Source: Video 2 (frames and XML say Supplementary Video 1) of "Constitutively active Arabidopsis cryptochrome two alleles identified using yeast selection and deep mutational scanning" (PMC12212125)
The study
The authors mutate part of the plant blue-light receptor CRY2, select variants in yeast by their interaction with the partner protein CIB1, and test chosen variants in other assays, including in human cells.

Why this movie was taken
To compare variants for CRY2 self-association in live HEK293T cells. Each cell expresses the CRY2 photolyase homology region (CRY2PHR), wild type or with one amino acid change, fused to EYFP (shown in grey); self-association can alter how the EYFP is distributed. Spinning-disc microscopy, 60x objective. Top row: text and clock (min:s), WT, W374A, M378R. Bottom row: D393S, D393A, S401F, P405L. Cells were kept dark beforehand; blue light was given at the start of imaging and every 5 s. Clock 00:00 to 01:30. No scale bar; frame interval not stated.

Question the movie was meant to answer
How is each EYFP-tagged variant distributed in the cell at the start, and does that change during blue light exposure?

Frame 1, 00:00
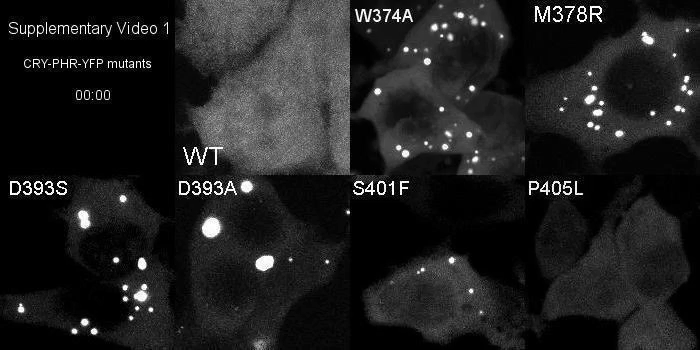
The cells are HEK293T expressing CRY2PHR, the flavin-binding light-sensing domain of a plant cryptochrome, fused to EYFP. Human cells lack plant CRY2 partners such as CIB1, so clustering here should mainly report the receptor's own self-association. From other work, dark CRY2 is largely monomeric and blue light drives it into tetramers, more completely at higher concentration [PMC12661439]. Two mutated residues belong to the flavin photochemistry: W374 to the tryptophan chain that passes electrons to FAD, and D393 to the flavin's proton-donor site. The test is whether each variant assembles without light, only with it, or not at all.

At the onset of light, wild type is dispersed equally through cytoplasm and nucleus, as expected of mostly unassembled protein, and P405L is similarly diffuse, though dimmer and unequal between cells. W374A, M378R, D393S and D393A already hold bright bodies, mostly cytoplasmic, largest and few in D393A, while S401F has a few small puncta in otherwise diffuse signal. Bodies this large probably grew in the dark. Diffuse wild type argues against enough stray light to trigger a normal receptor, but a hypersensitive variant or misfolded aggregates could look the same. In the companion membrane-recruitment movie these four variants already sit with CIBN at the membrane before wild type does, which favours an active-like dark state over simply dead protein. Their diffuse pools are also dimmer in the nucleus than in the cytoplasm, perhaps because even unresolved oligomers enter it poorly.

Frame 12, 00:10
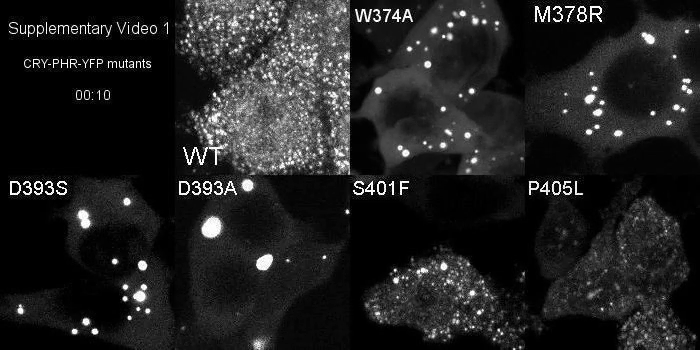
Blue light drives wild-type CRY2PHR from dispersed protein into clusters within seconds. Fine puncta fill the cells by 5 s and are brighter and coarser by 10 s, most clearly in the cytoplasm, while the nuclear region stays finer-grained. This is too fast for new synthesis, so existing molecules are probably being photoactivated, oligomerizing on contact, then growing by capture or merging.

S401F also responds strongly: many new puncta join its few pre-existing ones, so its photochemistry and assembly surfaces still work despite some dark association. P405L responds too, and its cells differ. The brightest is densely punctate by 5 s, while its dimmest neighbour shows only a few spots by 10 s, as expected if clustering depends on concentration, so a weaker interaction isn't proven. In one P405L cell the first assemblies include a short rod, perhaps protein gathering on an existing structure.

W374A, M378R, D393S and D393A keep their old bodies and gain no obvious new puncta. W374A is the most telling, because its substantial diffuse pool still fails to cluster visibly. That need not mean blindness to light: in other work W374A is severely impaired in photoreduction yet still forms more oligomers in light, too small to resolve here [PMC12661439].

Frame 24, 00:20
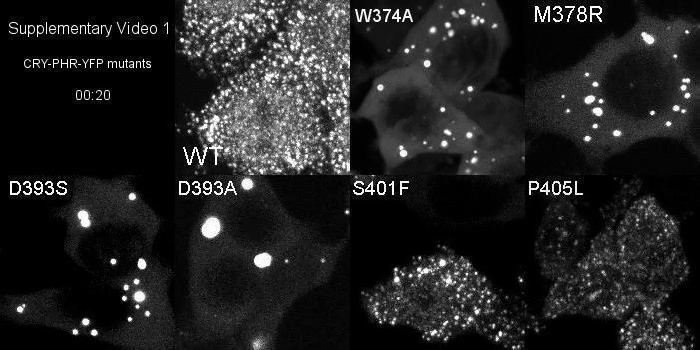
Assembly is shifting from making new clusters to growing existing ones. In wild type, cluster number stops rising while the cytoplasmic puncta become larger and brighter through 15 and 20 s and the haze between them darkens, so clusters are probably drawing down the free CRY2PHR pool and merging where they meet. Individual fusions can't be followed in such a crowd, and a loose ring of clusters near the cell edge at 15 s loses its shape again. The nuclear region remains finer-grained. It began as bright as the cytoplasm, so a shortage of protein is an unlikely cause; chromatin probably restricts encounters, as elastic chromatin does for other condensates [PMC10541124].

S401F coarsens in the same way. P405L is catching up: it is still adding puncta, even in the dimmest cell, where the first spots stay in place and brighten. That confirms that it can photoassemble, and the lag of its dim cells fits low expression.

W374A, M378R, D393S and D393A still form no obvious new puncta. Their bodies mostly drift or turn, though in M378R one of two close neighbours moves away from the other. W374A's diffuse pool persists, so repeated pulses have not rescued visible clustering.

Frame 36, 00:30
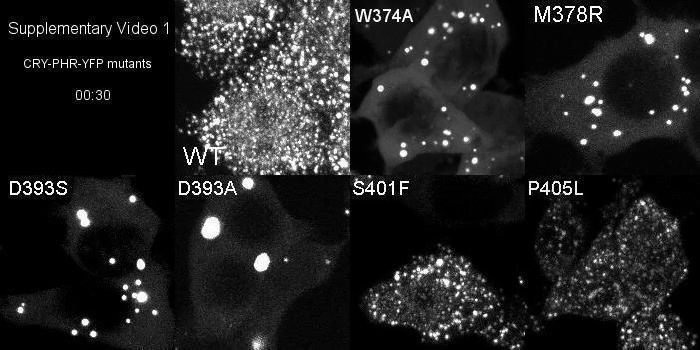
Wild-type assembly is slowing into gradual coarsening. Its cytoplasmic clusters become somewhat larger and more clearly separated, with darker gaps between them, whereas the first 10 s transformed the whole cell. This fits a shrinking free pool, with growth now depending more on slow cluster encounters. The nuclear region is still finer-grained but its grain is gaining contrast, so assembly there is running more slowly rather than standing still.

S401F follows the same course, with bright cytoplasmic clusters around a finer-grained interior. P405L is still gaining contrast, its many puncta brightening but remaining dimmer than wild type's. Its dimmest cell is furthest behind, which points to protein level as at least part of the difference.

The four body-forming variants still add no clear light-induced puncta. Their bodies drift, and one large D393A body changes outline, probably by turning or deforming. In D393S, a small body hidden against the largest one at 20 s emerges from it by 30 s, so the two had only touched or overlapped in depth. A touching pair elsewhere stays distinct rather than rounding into one, hinting at gel-like or solid material, though 10 s is short and the two may only overlap in projection.

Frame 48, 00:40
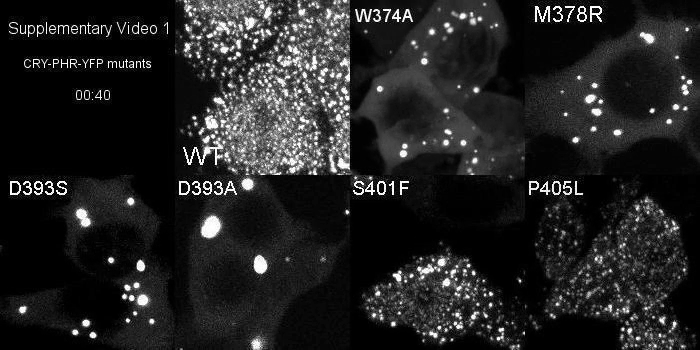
Wild-type CRY2PHR clusters are regrouping as they slowly coarsen. Near the cell edge, neighbouring clusters gather into a lumpy, irregular clump, as they had more loosely at 00:15, and elongated clumps appear elsewhere in the cytoplasm. They have not rounded up, which suggests sticky, gel-like assemblies held by many weak contacts rather than freely fusing droplets, although unresolved neighbours could look the same. The number of resolved clusters barely changes over these 10 s, so widespread merging isn't shown. The gaps around them continue to clear. The nuclear region's grains become more distinct but stay small, so assembly there proceeds, only more slowly.

S401F changes little beyond rearrangement of its bright clusters, probably because most of its available protein has already assembled. P405L's puncta still gain contrast, most clearly in its dimmest cell.

W374A, M378R, D393S and D393A still show no clear light-induced clustering, and W374A's diffuse pool persists. D393S's touching pair remains two bodies, while the small body that left its largest one now stands clear of it. D393A's oval body shifts orientation without becoming round, consistent with stiff or slowly relaxing material.

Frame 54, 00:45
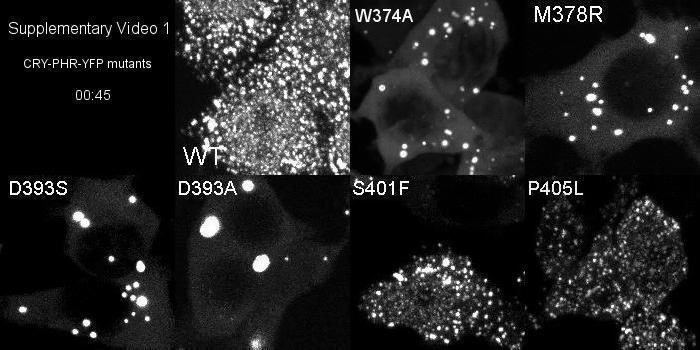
Wild-type CRY2PHR is now mostly rearranging clusters it has already built, with little visible net growth over these 5 s. The clump near the cell edge changes outline and looks less blocky but stays irregular, so its parts may be loosely attached or simply crowded together. The nuclear region keeps its finer grain. S401F clusters in the main cell also shift without an obvious gain, and P405L remains finely punctate, so these cells are past their fast phase. A much dimmer S401F cell beside the main one is only starting: its cytoplasm, smooth until now, shows its first sparse puncta around an empty nucleus. That is tens of seconds behind its bright neighbour, probably because low concentration slows nucleation or growth to a visible size.

In D393A, two faint specks sharpen into small points. Both were already there, so they more likely moved into focus than assembled in response to light. Its oval body tilts and looks broader, from turning or deforming. The D393S pair swivels together yet remains two lobes, suggesting that the bodies adhere without fusing. W374A and M378R still gain no clear new clusters.

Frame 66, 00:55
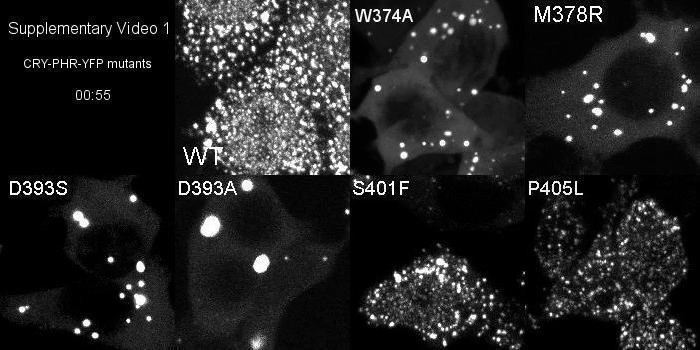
The bright wild-type and S401F cells have slowed greatly, with existing clusters being shuffled more than new ones made, while slower cells and compartments catch up. Wild-type CRY2PHR keeps crowded, irregular cytoplasmic clusters, and the clump at the cell edge shifts shape without rounding up. The nuclear region stays finer-grained, but its grains have kept gaining contrast for nearly a minute, so assembly there is delayed and slow, not capped early. S401F's brightest clusters shift around its finer-grained interior. In its dim neighbour, puncta become more numerous in the cytoplasm. P405L's dimmest cell also brightens its puncta further.

In D393S, the small body that had moved clear of the largest one comes back against it, giving it a lumpy outline instead of a rounder, merged one. Along with the still two-lobed pair, this favours contact without rapid fusion, although overlap in depth is possible. D393A's two small points fade again, supporting focus drift rather than light-driven assembly. W374A and M378R bodies only drift, and W374A's diffuse pool remains unclustered.

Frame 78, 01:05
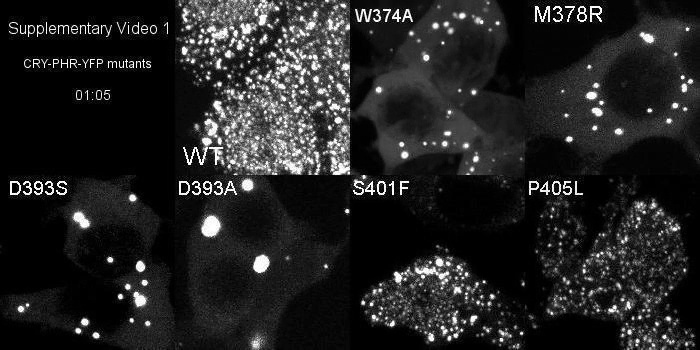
Light-responsive CRY2PHR is slowly coarsening, with movement and regrouping of built clusters the most obvious activity. Wild-type clusters are becoming slightly fewer and larger, as expected if some join or small ones feed large ones. At the cell edge the clump opens into a curved, lumpy arc with a darker centre rather than compacting into a sphere. This fits loosely adhering clusters, perhaps gathered around an organelle that excludes them, though crowding in depth could give the same shape. Nearby, a row of clusters lines a dark gap, probably a cell border or an excluded structure. The nuclear region is still finer-grained but gaining contrast.

S401F's main cell shows little further gain, while its dim neighbour keeps adding puncta around the nucleus. P405L's puncta outline a dark void that has been clearing since about 00:40, possibly an organelle excluding them.

In D393S, the small body seen against the largest one looks partly distinct again, and elsewhere a small satellite that had touched a larger body through 00:55 now stands apart. Such contacts are therefore reversible or only overlap in projection, and are weak evidence for firm sticking. The two-lobed pair persists. W374A, M378R and D393A still gain no clear light-driven clusters.

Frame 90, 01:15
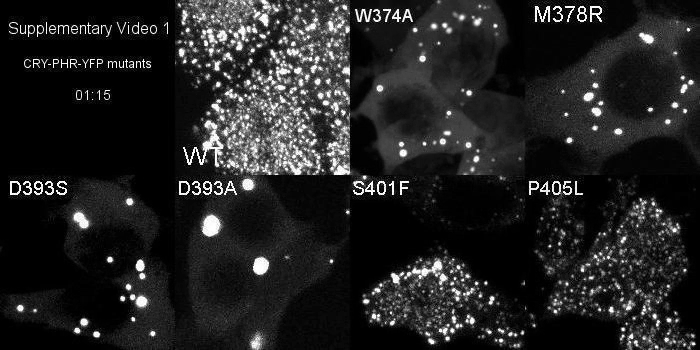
Wild-type CRY2PHR keeps its loosely held clusters rearranging, with little net change in their number or size over these 10 s. The arc at the cell edge breaks into a lumpy column by 01:10 and then into more separate clusters, so it was a passing arrangement. That weakens my suggestion that they were gathered around an organelle and fits weak adhesion or simple crowding. The nuclear region remains finer-grained, its grains still slowly gaining contrast. S401F's main cell mostly regroups, while its dim neighbour now has clear puncta around an empty nucleus, so this variant assembles even at low protein level, only later. P405L's small void persists, consistent with an excluded structure.

D393S now gives clearer evidence of reversible contact or projection overlap: one small body beside the largest one separates and a satellite elsewhere drifts farther from its old partner. A second small body is no longer distinguishable against the largest one, so the rounder outline could hide it. The two-lobed pair still does not fuse. D393A's oval body looks rounder, but it was about as compact at 00:05 and 00:20, so turning end-on is likelier than relaxation. W374A and M378R bodies only shift, with no clear new clusters, and W374A's diffuse pool remains.

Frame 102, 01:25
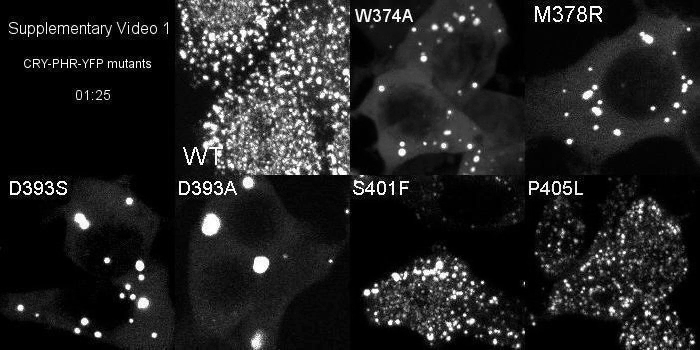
Wild-type clusters continue to regroup and slowly coarsen. Those at the cell edge gather back into a hooked, lumpy arc by 01:20 and largely hold it at 01:25. Recurring loose groupings fit weak adhesion or crowding, or an unseen object they surround, so an organelle isn't excluded. The nuclear region keeps its finer grain while still gaining contrast. S401F's main cell mainly rearranges, and its dim neighbour keeps its clear, late-forming puncta. The dimmest P405L cell shows more distinct puncta, the latest step in a rise that has run through the whole exposure, so slow continued growth is more likely than a focus shift alone.

Among the body-forming variants, two neighbouring W374A bodies move apart, so these assemblies remain mobile, yet its diffuse pool still doesn't cluster. In M378R, a small body comes up against a larger one, giving an elongated outline, either contact or overlap in depth. D393S's pair remains two-lobed, and a small bump reappears on its largest body, so a partner hidden there had probably not fully merged. D393A's oval body stays compact, leaving turning and slow relaxation unseparated within this interval.

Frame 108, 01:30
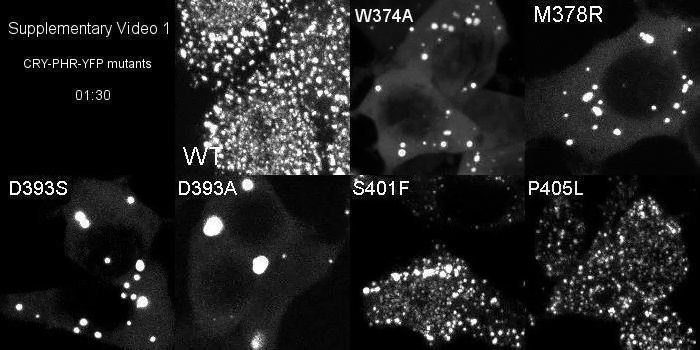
Light-responsive CRY2PHR ends the movie still coarsening slowly, with regrouping the main change in this last step. Wild type's hooked clump at the cell edge persists without rounding up. Since 00:30 its resolved clusters have fallen by about a fifth and become about a quarter larger, and the nuclear region, though finer-grained, has gained proportionally more contrast than the cytoplasm. S401F's larger clusters still form a row beside the nucleus, built up gradually since about 00:40, probably by crowding or weak adhesion. Its dim neighbour stays clearly punctate. The dimmest P405L cell keeps its bright puncta, so their gain was not a passing focus effect.

The dark-formed bodies only move: two in W374A draw closer, D393A's oval body lengthens again, favouring turning over relaxation, and D393S's pair stays two-lobed. After 90 s, W374A, M378R, D393S and D393A show no clear light-driven clustering. Disturbed photochemistry alone doesn't explain that: W374A is constitutively active in plants [PMC7782693] and still forms more oligomers in light in HEK293T [PMC12661439]. Dark activity, sequestration in the bodies and misfolding remain possible together. Wild type, S401F and P405L clearly photoassemble; whether their clusters dissolve in darkness wasn't tested here.

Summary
CRY2PHR-EYFP reports the photoreceptor's self-association in human cells. From other work, blue light switches largely monomeric CRY2 into oligomers, more completely at higher concentration [PMC12661439]. At 00:00 wild type and P405L are diffuse, and S401F is mostly diffuse with a few puncta. Wild type forms fine puncta throughout the cell by 00:05 and coarser ones by 00:10, too fast for new synthesis. Its cytoplasm is half-way to its final clustering by about 8 s, its nuclear region only by about 19 s. S401F responds similarly. P405L responds more dimly, its brightest cell before its dimmest. By 00:30 the haze between clusters has darkened, consistent with depletion of free protein. Slow coarsening then continues: by 01:30 wild type has about a fifth fewer resolved clusters, each larger, the nuclear grain has kept gaining contrast, and P405L's puncta have brightened.

W374A, M378R, D393S and D393A hold bright, mostly cytoplasmic bodies from the start. These move, turn and sometimes touch and part through 01:30, with no clear light-driven clustering.

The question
At the start, wild type and P405L are diffuse, S401F is mostly diffuse with a few puncta, and W374A, M378R, D393S and D393A have bodies plus diffuse protein, with the nucleus depleted (00:00). Blue light redistributes wild type, S401F and P405L into many clusters (00:05 to 00:30, still coarsening at 01:30). The other four show no clear light-dependent change, only movement of existing bodies (00:00 against 01:30).

The movie answers the distribution question clearly for these cells. It answers only partly how each mutation affects self-association: few cells are shown, expression differs, small oligomers are invisible, and bodies could be misfolded aggregates. W374A shows the limit, since in other work it still forms more oligomers in light [PMC12661439]. There is no unlit control or dark recovery.

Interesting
Clustering is delayed in dim cells of the same variant. A very dim S401F cell shows its first puncta at about 00:45 and clear ones from 01:15, and P405L's dimmest cell reaches half its final clustering at about 19 s against 12 s in its brightest. Low protein concentration probably delays nucleation or growth. Moderately sure, since focus could contribute. Test: measure delay against starting EYFP intensity in many cells, which would also show whether P405L is truly weaker.

Wild-type clusters grow more slowly over the nuclear region than in cytoplasm, although both were equally bright at 00:00, so a shortage of protein is unlikely. Chromatin may limit cluster encounters. The difference is clear; its cause is uncertain. Test: image in three dimensions with a nuclear marker, comparing nuclear and cytoplasmic constructs at matched concentrations.

Visible clustering and partner binding come apart. In the companion recruitment movie all six variants, including P405L, are already with CIBN at the membrane at the start, yet P405L is diffuse here until lit. Dark binding therefore need not produce visible bodies, and the body-forming variants are not simply inactive. Moderately sure, as the two movies use different tags and cells. Test: measure binding and clustering in the same cells in strict darkness, with photobleaching recovery and chaperone markers to tell active assemblies from aggregates.

